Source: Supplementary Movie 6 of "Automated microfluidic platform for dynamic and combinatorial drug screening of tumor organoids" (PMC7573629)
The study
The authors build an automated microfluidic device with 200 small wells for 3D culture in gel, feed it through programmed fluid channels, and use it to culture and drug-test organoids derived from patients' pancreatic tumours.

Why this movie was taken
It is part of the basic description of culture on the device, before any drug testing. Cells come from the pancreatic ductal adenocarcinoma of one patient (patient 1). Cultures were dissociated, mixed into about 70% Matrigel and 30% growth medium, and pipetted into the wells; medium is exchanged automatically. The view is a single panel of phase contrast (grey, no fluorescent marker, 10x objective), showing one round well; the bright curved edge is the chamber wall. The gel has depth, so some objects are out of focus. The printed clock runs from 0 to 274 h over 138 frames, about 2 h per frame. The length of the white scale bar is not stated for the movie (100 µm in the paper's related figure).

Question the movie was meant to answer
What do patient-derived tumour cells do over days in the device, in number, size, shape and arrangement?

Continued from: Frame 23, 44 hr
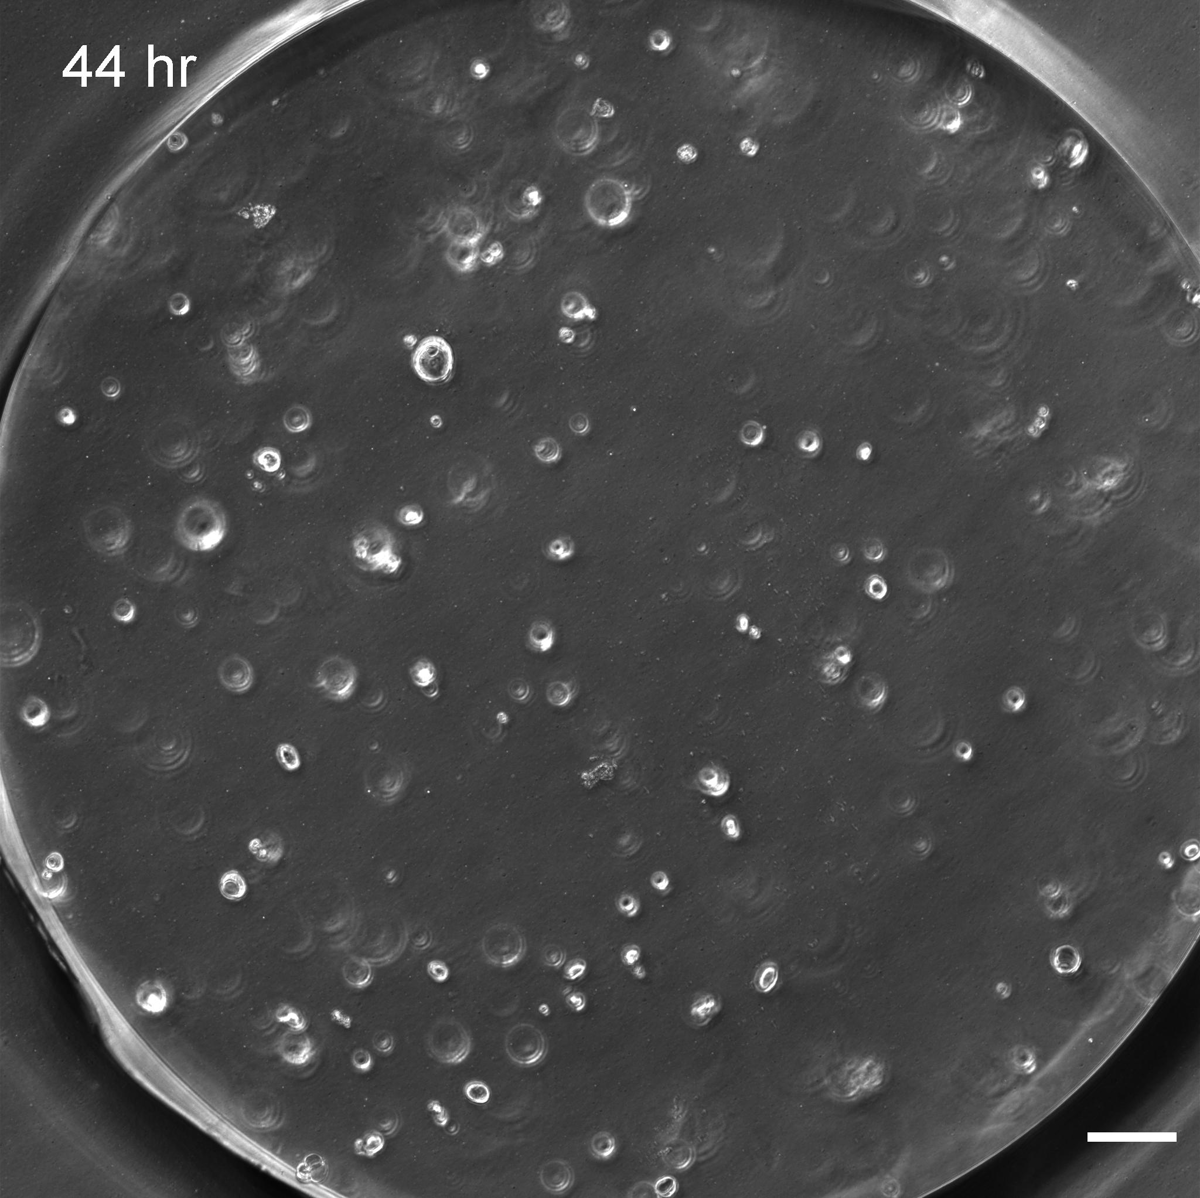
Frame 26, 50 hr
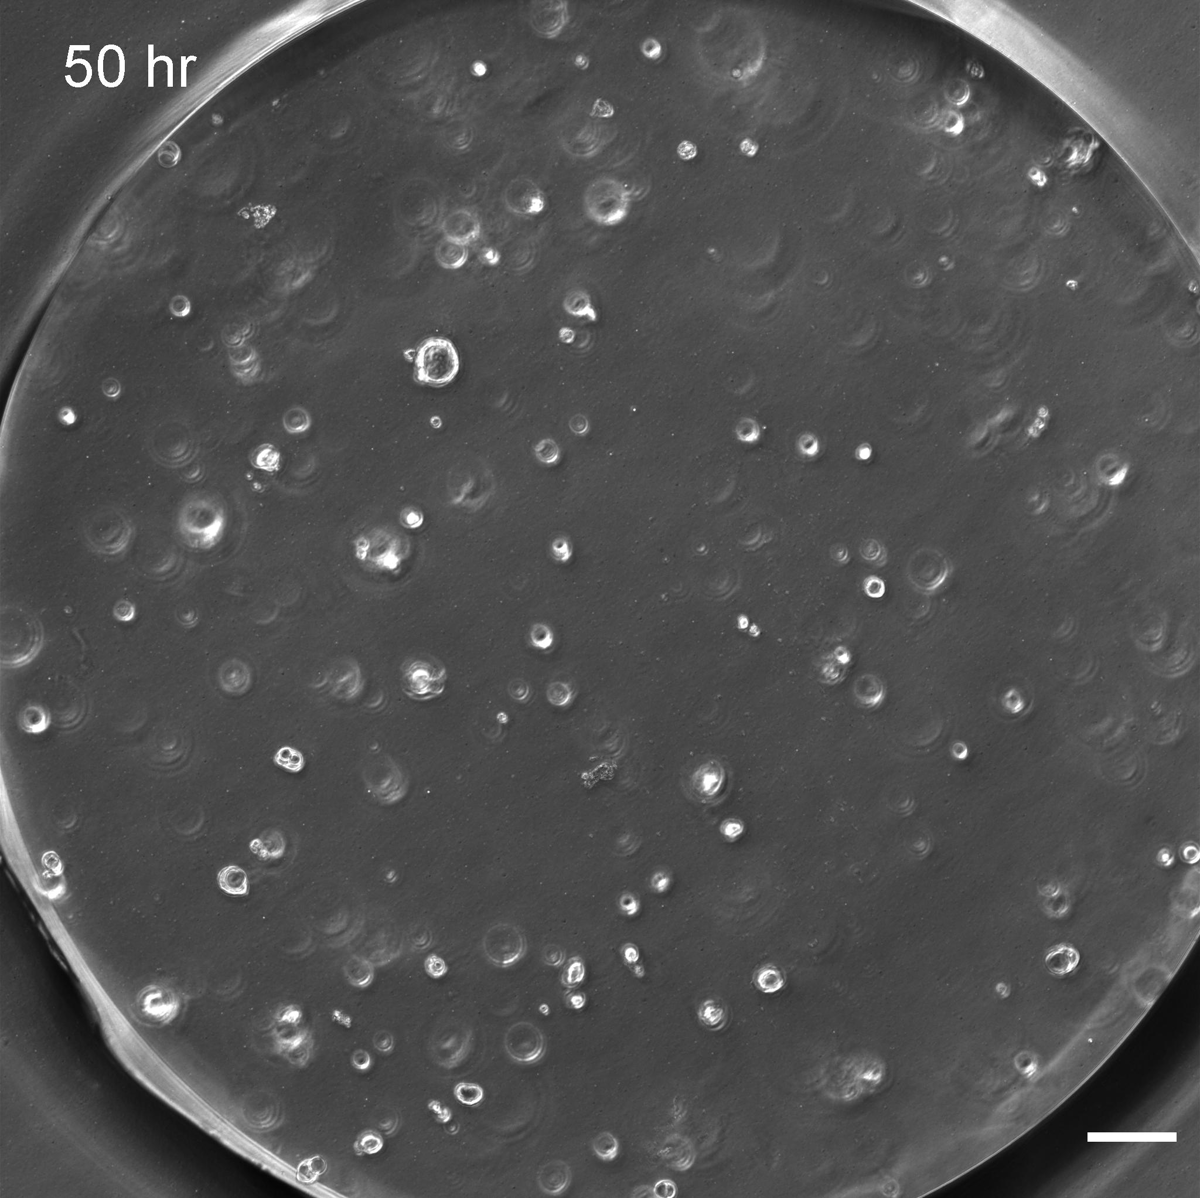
The tumour units keep meeting and reshaping, and some are probably growing. Near the lower left wall, a small bright unit and the larger rounded unit below it draw into one elongated body, a possible coalescence, although overlap in depth could mimic it. The sphere released earlier from the chain keeps a clear rim around a darker centre, so it too may be starting a lumen. A diffuse clump by the upper wall now has a smooth circular contour, consistent with continued compaction.

The oval unit in the lower left lengthens, rounds, then shows two distinct compartments by 50 h. This is good evidence for at least two cells, but since it looked partitioned before, a doublet turning in the gel fits as well as a new division. The compact unit that became two-lobed at 44 h is rounder again, which weakens cytokinesis as the explanation there.

The large sphere widens until 48 h, then shrinks partway. A fluid-filled cyst could swell and leak, but its interior is granular, so focus change or cell rearrangement remains possible. Many isolated cells barely change.

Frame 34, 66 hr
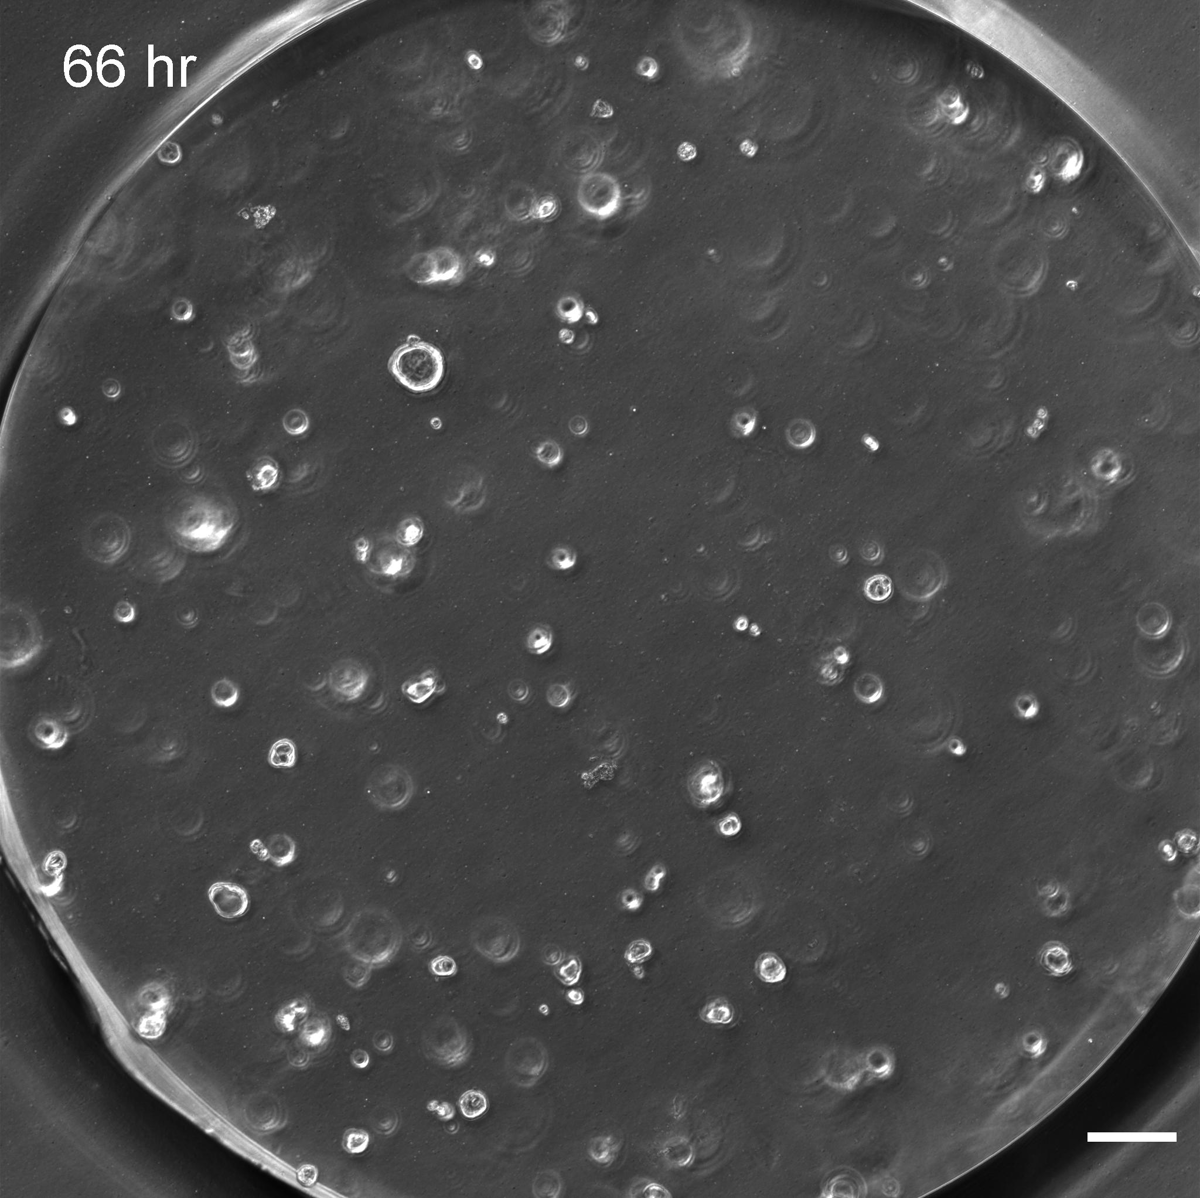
The tumour units are now remodelling in ways that make hollow, fluid-filled structures more plausible. The large travelling sphere shrinks by 52 h, turns angular and then oval through 64 h, and is wider and round by 66 h, with a bright continuous rim around a darker, granular centre. The sphere released from the chain opens into a clear ring at about 54 h and keeps widening. Ion and water transport into a lumen, with leakage or contraction of the wall, could drive such cycles; rotation and focus remain alternatives. The large sphere's small attached cell moves from the side to the top, consistent with turning or crawling. A ring-like unit near mid-height also shrinks to a lobed body between 60 and 64 h, too quickly for ordinary cell loss and perhaps a cyst deflating.

Above the large sphere, two rounded units blend into one elongated body by 60 h, possibly coalescing. At the lower left wall, by contrast, the two units that seemed to become one at 32 h are two stacked lobes again by 66 h, so they more probably overlapped in depth than fused. The elongated body beside them is two-lobed as well. One small right-of-centre cell becomes a doublet, possibly by division.

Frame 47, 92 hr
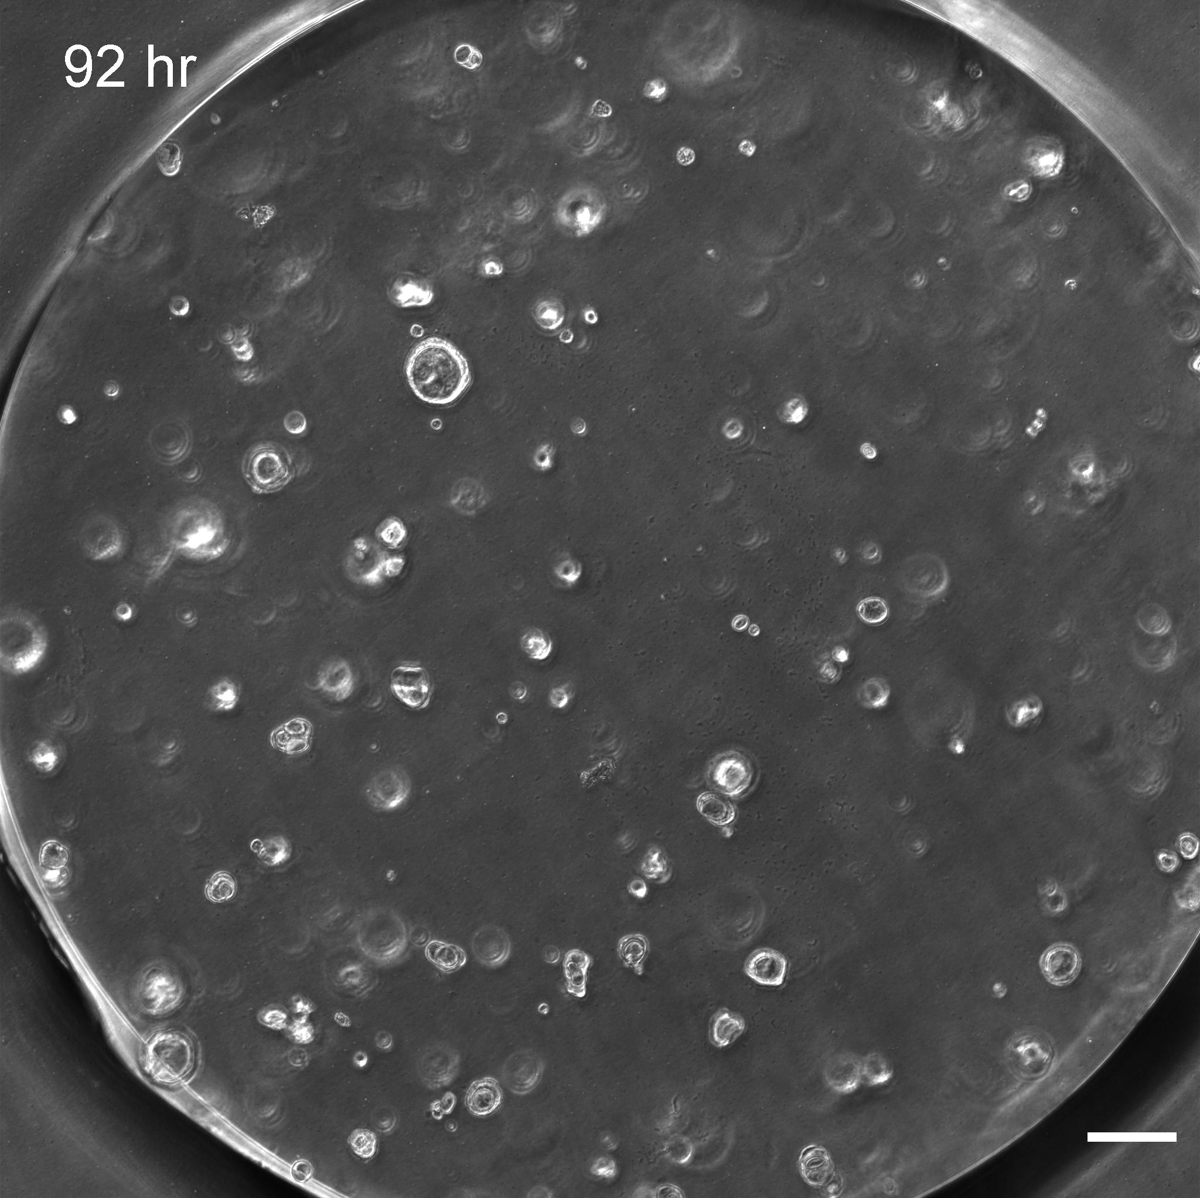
Growth now stands out alongside remodelling, and the units are diverging into hollow-looking and solid forms. The large travelling sphere is oval at 88 h but round and wider at 92 h, with a thinner double-contoured rim. That is consistent with fluid secretion into a lumen, since four hours is short for division alone. Its small satellite cell is now detached, so it was never firmly integrated.

The first abrupt collapse comes from the sphere that left the chain. It has been a wide ring for about a day, buds at 76 h, and by 78 h is a small body about half as wide, which stays small and partitioned. So large a loss within two hours fits a cyst losing its fluid far better than cell death.

A compact unit to the large sphere's lower left, the former trefoil, develops concentric contours from about 84 h. The lower of the two stacked bodies at the lower left wall opens into a broad ring by 80 h while the upper stays compact, further evidence that they are separate units.

Elsewhere, several units enlarge with visible internal compartments, probably through proliferation, though no mitosis is resolved. The pair below centre closes its gap but keeps separate outlines: contact without fusion. Many single cells remain unchanged, suggesting that they are quiescent or non-viable.

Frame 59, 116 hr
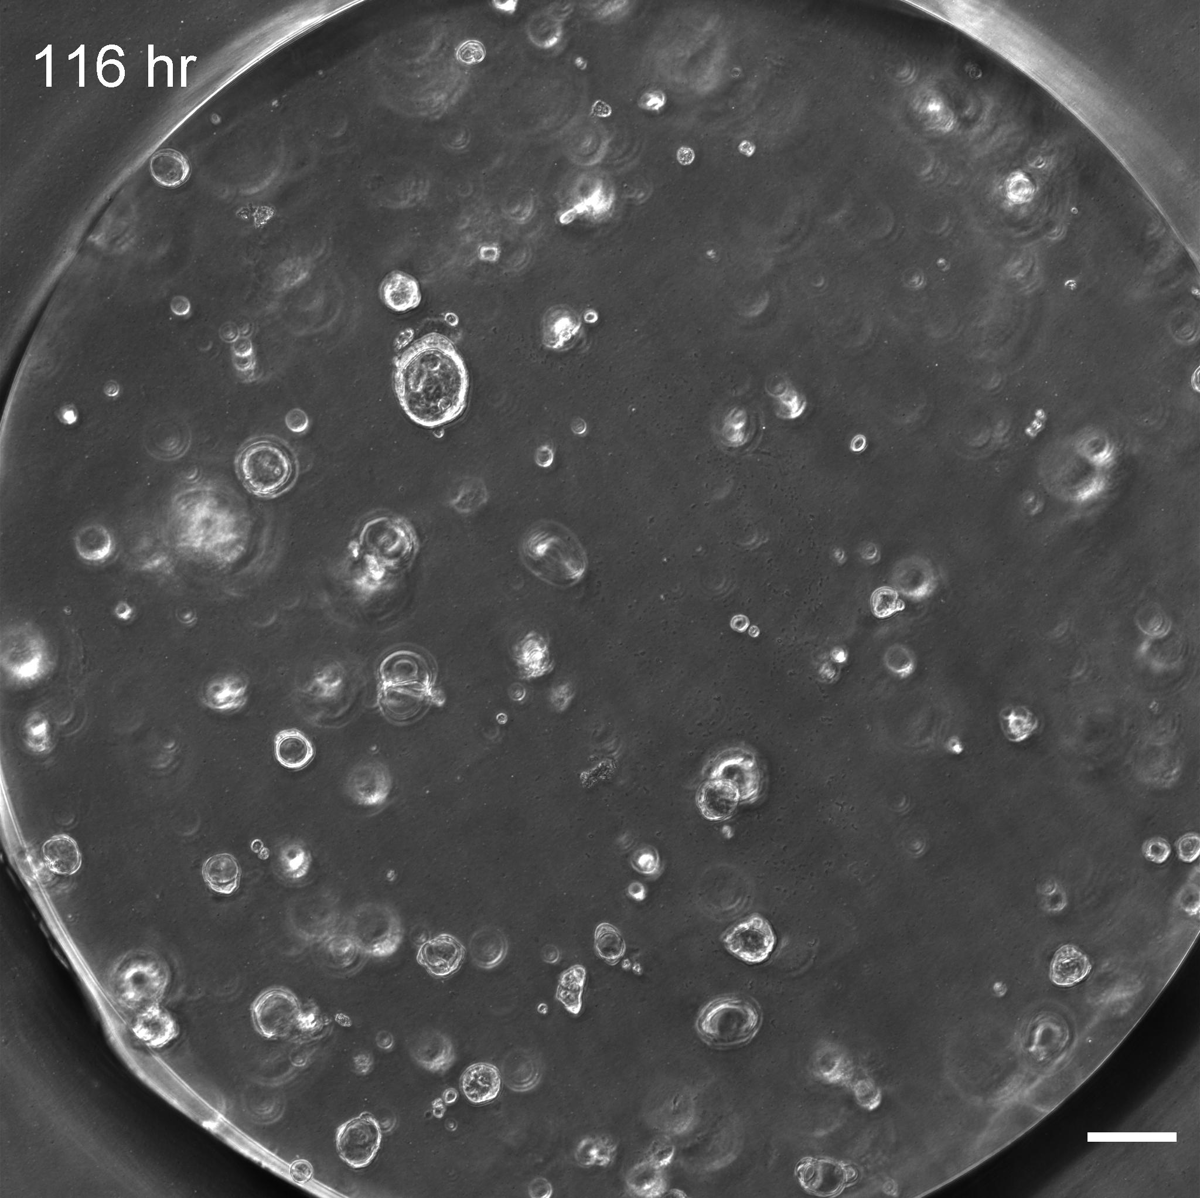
Hollow, cyst-like growth is now spreading through the culture. The large sphere expands steadily to about 108 h, then narrows into an oval with a thicker-looking wall. Small bodies gather at its upper edge, perhaps extruded or dying cells. Left of centre, a compact unit opens into a ring about twice as wide within 8 to 12 h, and a small central body becomes a broad, thin-contoured oval. Division alone would rarely do this so fast, so ion-driven water entry into a lumen is likely, though focus contributes.

Below and left of these, a three-compartment unit becomes a single smooth ring at about 110 h with little net enlargement, as if small lumens joined or its cells rearranged around one cavity. Inflation remains reversible and loss can be abrupt: near the lower right wall, a taut ring at 104 h is a small, lobed granular body at 106 h, and the ring at the lower left wall shrinks to a compact body between 110 and 116 h.

The pair below centre now overlaps, but fusion remains unproven. Many single cells stay unchanged.

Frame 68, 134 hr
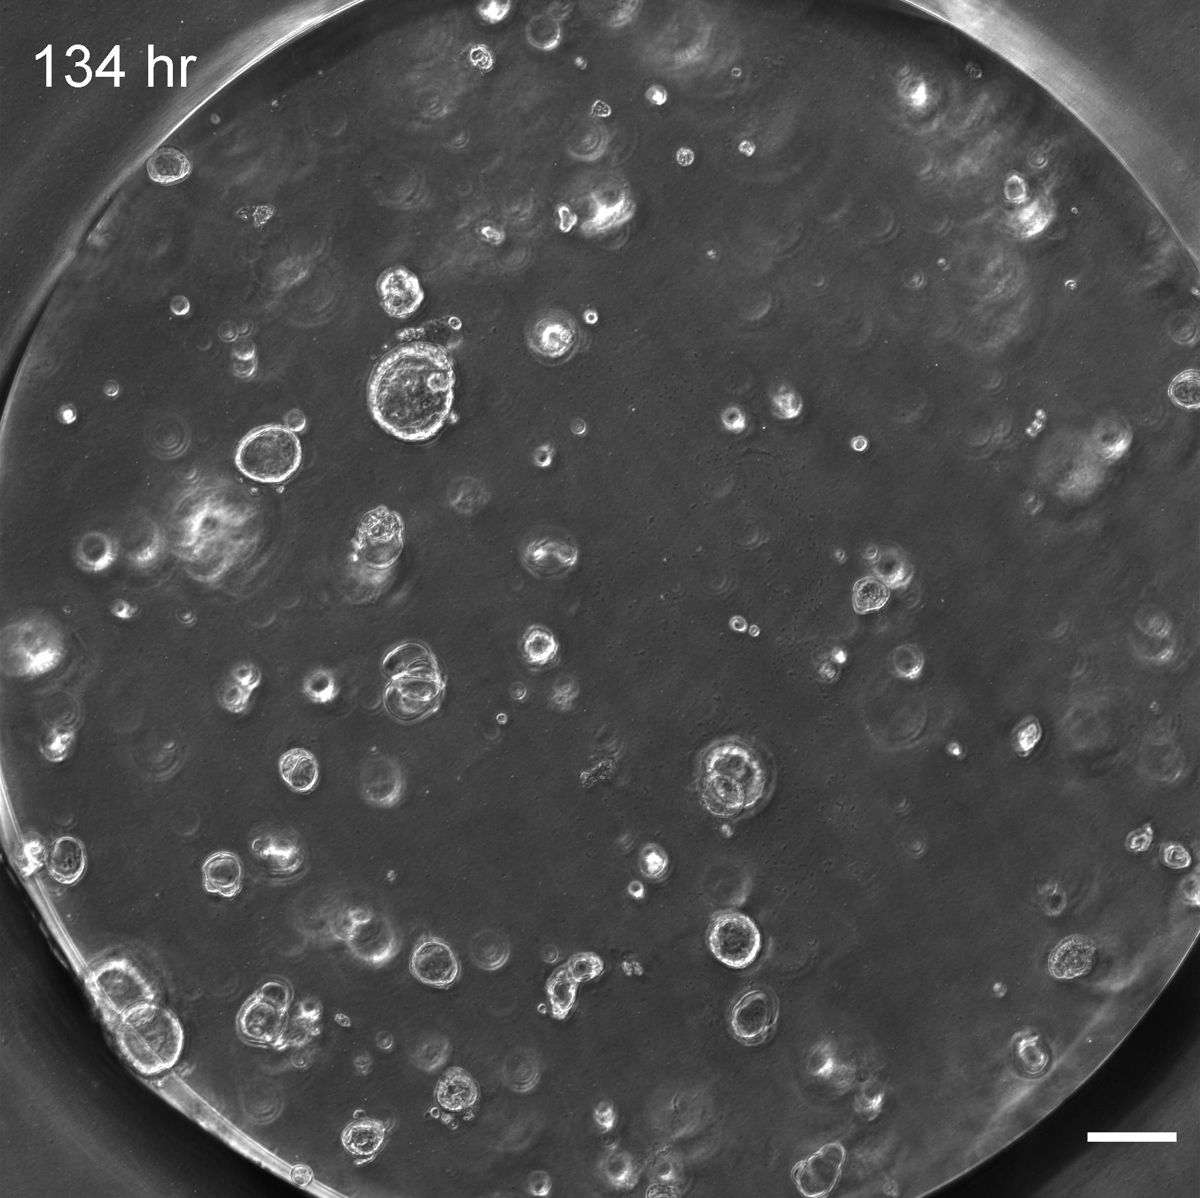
Cyst inflation and collapse now run side by side, and neighbouring units keep different timing, which argues against one culture-wide trigger here. The large sphere expands steadily and rounds up, its wall becoming beaded with cells; the small ring at its upper right could be a cell cluster or second lumen, or merely overlap. The unit to its lower left narrows, then opens by 134 h into a clear, single-contoured oval. At the lower left wall, the collapsed body re-inflates beside its partner. Their boundary flattens but persists, so two epithelial walls are probably pressing together without their lumens joining.

The single ring I thought might mark lumen joining folds from about 120 h and ends as a smaller, partitioned body, so that cavity was not stable. A unit above it also shrinks to a granular oval, consistent with leakage or contraction.

The smaller unit of the pair below centre slides across until it lies within the larger one's outline by about 126 h. Both walls stay visible where they cross, so the two are more probably passing at different depths than merging. Lower down, an elongated unit and its oval neighbour meet to form a bent chain, so assembly by contact may continue.

